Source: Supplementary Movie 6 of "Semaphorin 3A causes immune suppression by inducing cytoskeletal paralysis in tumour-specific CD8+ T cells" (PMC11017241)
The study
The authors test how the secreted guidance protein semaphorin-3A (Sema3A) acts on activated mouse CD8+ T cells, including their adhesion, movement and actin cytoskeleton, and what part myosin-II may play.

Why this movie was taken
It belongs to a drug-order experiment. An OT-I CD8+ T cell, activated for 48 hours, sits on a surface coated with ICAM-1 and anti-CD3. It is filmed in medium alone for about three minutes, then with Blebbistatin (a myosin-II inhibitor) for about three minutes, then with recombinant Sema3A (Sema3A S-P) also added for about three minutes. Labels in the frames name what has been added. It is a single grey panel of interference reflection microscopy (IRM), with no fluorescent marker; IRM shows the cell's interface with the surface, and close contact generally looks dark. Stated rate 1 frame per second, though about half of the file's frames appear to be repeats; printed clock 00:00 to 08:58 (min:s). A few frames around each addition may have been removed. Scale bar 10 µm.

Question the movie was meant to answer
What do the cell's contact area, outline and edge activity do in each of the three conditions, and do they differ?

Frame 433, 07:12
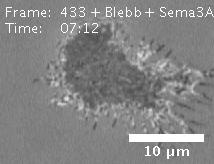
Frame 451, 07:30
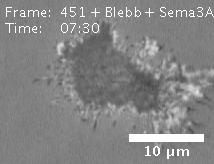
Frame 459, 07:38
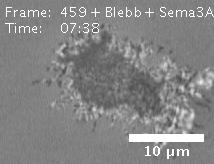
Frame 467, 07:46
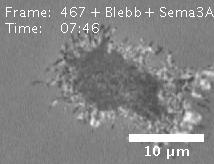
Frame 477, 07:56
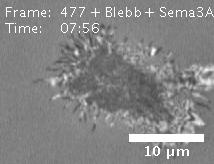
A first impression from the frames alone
The zone of darkest, smoothest contact switches from the front to the rear before the front gives way. In medium, several frames (about 01:08-01:47) show a smooth dark band of contact just behind the leading edge and a more mottled cell body. By 07:25-07:38 the darkest and smoothest zone is instead at the rear, where contact is spreading. The main front retreat and its crown of fibres come later, from about 07:43-08:11. By 08:58 the cell is waisted, with active margins at both ends. Tight apposition may therefore report where protrusion is dominant, and the rear may gain that identity before the old front loses its own. Weakened front-rear polarity after myosin-II inhibition is an established possibility. The order of events here, and any Sema3A contribution, are inference from one cell.

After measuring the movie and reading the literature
Darkest cell contact switches ends during a reversal
In one drug-treated T cell the darkest part of its contact moved from the front to the rear as the cell reversed, about ten seconds before the front's fast retreat but well after the front had stopped and begun to slip back.

A crawling T cell normally has one front and one rear. Here one cell, given the myosin-II inhibitor Blebbistatin and then Sema3A, partly reverses. The first reader saw the darkest, smoothest contact move to the rear before the front gave way, and proposed that close contact marks the protruding end.

The switch is real in this one cell. The darkest point was never in the rear half in medium and always there at frames 437-490, whatever axis was used. It crossed for good at 426-428. The rear was not smoother than the front.

The order is only partly as described. The front had lost ground from frame 362-385, and the cell's net motion turned at 367-369. About a minute later, rear area gain (417-421) and rear darkening (419-426) begin, and fast front retreat (426-435) follows within about ten seconds in most fits. Darkening therefore precedes collapse of the front, but not its failure.

The meaning is mixed. While the cell crawled, the darkest contact lay toward the next direction of travel: 14 of 14 samples in medium, 88% in Blebbistatin and 93% during the reversal, and 81% in the Movie 5 cell in medium. But sector by sector darkness did not predict edge advance after drug, the rear lightened while still extending, and in Movie 5 alignment vanished after drugs while the contact was darkest when shrunken and still. Darkness fits the travelling end of a polarised cell, but also compact, motionless contact.

Shading from image processing may contribute. Simulated background subtraction gives about 3 levels of the 12-level change and the wrong onset. Focus cannot be tested.

The best account is a partial polarity reversal in a cell with myosin II inhibited, with a transient close contact at the old rear. Cause is untested: there is no vehicle or single-drug control and only one reversal. The paper plots contact area and outlines, not darkness or polarity. A rear gaining front identity before the old front loses it, under myosin-II restraint, is already shown in neutrophils, and myosin-IIA loss in T cells breaks symmetry and enlarges contact. Only the contact readout is new, in one cell. Interest is low.

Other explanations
1. First reader's full reading: darkness reports dominant protrusion and the rear gains front identity before the front loses its own (about 15%). For: alignment with travel while crawling; rear darkening precedes fast front retreat by about 10 s in most fit windows. Against: front stall and net reversal came earlier; null sector tests after drug; Movie 5 after drug; rear not smoother.
2. Local compaction or contraction darkening, perhaps Sema3A-driven (about 13%). For: Movie 5 contacts darken as they shrink under Sema3A; switch about one minute after the Sema3A label. Against: the rear contact was gaining area at 425-480.
3. Display processing, tilt or focus as the main cause (about 12%; a contributor is likelier). For: dark shadows beside bright debris in Movie 5; background beside the rear fell from about 131-132 to 124-129 as the rear darkened; a simulated local background subtraction on a flat cell makes the rear darker by about 5 levels at 437-490 for filter scales of 20-30 px. Against: the same simulation gives -2.5 in medium and about -6 at 368-420, where +4.4 and +0.3 were seen, so it explains about 3 of the 12-level change and the wrong onset; left background steady. Focus remains untested.

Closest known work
Nearest, PMC8595366 (opened, passages): optogenetically reversed HL60 neutrophils. Same: rear gains front character (Cdc42) before the old front loses it, in a multi-step tug of war restrained by RhoA/ROCK/myosin II; the end with more Cdc42 is not always the driving front. Differs: Cdc42 reporter, channels, many cells. Left as new: only the IRM dark-contact readout of such a reversal, in one T cell.
PMC3421155 (opened, passages): Myh9-silenced T cells have larger IRM contact area, symmetry breaking and more motility. Differs: area only, no zone switching.
PMC2994845 (opened, passages): migrating T cells have a mid-cell high-affinity LFA-1 focal zone and intermediate-affinity LFA-1 at the leading edge; different readout.
PMC5062559 (opened, passages): LFA-1 tension and actin flow; mechanism only.
PMC3428288 (opened, passages): T cell migration on ICAM-1; no IRM zoning found.
PMC10150694, PMC5863766 (abstracts only): competing fronts in neutrophils; rear-driven response to repellents.

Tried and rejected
First segmentation split the cell; replaced. First Movie 5 segmentation caught the debris shadow; replaced. Spread of the low-pass image was not decisive on filtering, so a filter simulation was run. Surround-interior correlations were inconsistent (-0.79 to +0.55). Lagged trace correlations rejected as proof of lead: one slow event. Correction to my first draft: it called the interpretation unsupported; the whole-cell direction test went against that, so it is now partly supported. Movies 1-2 unusable by eye.

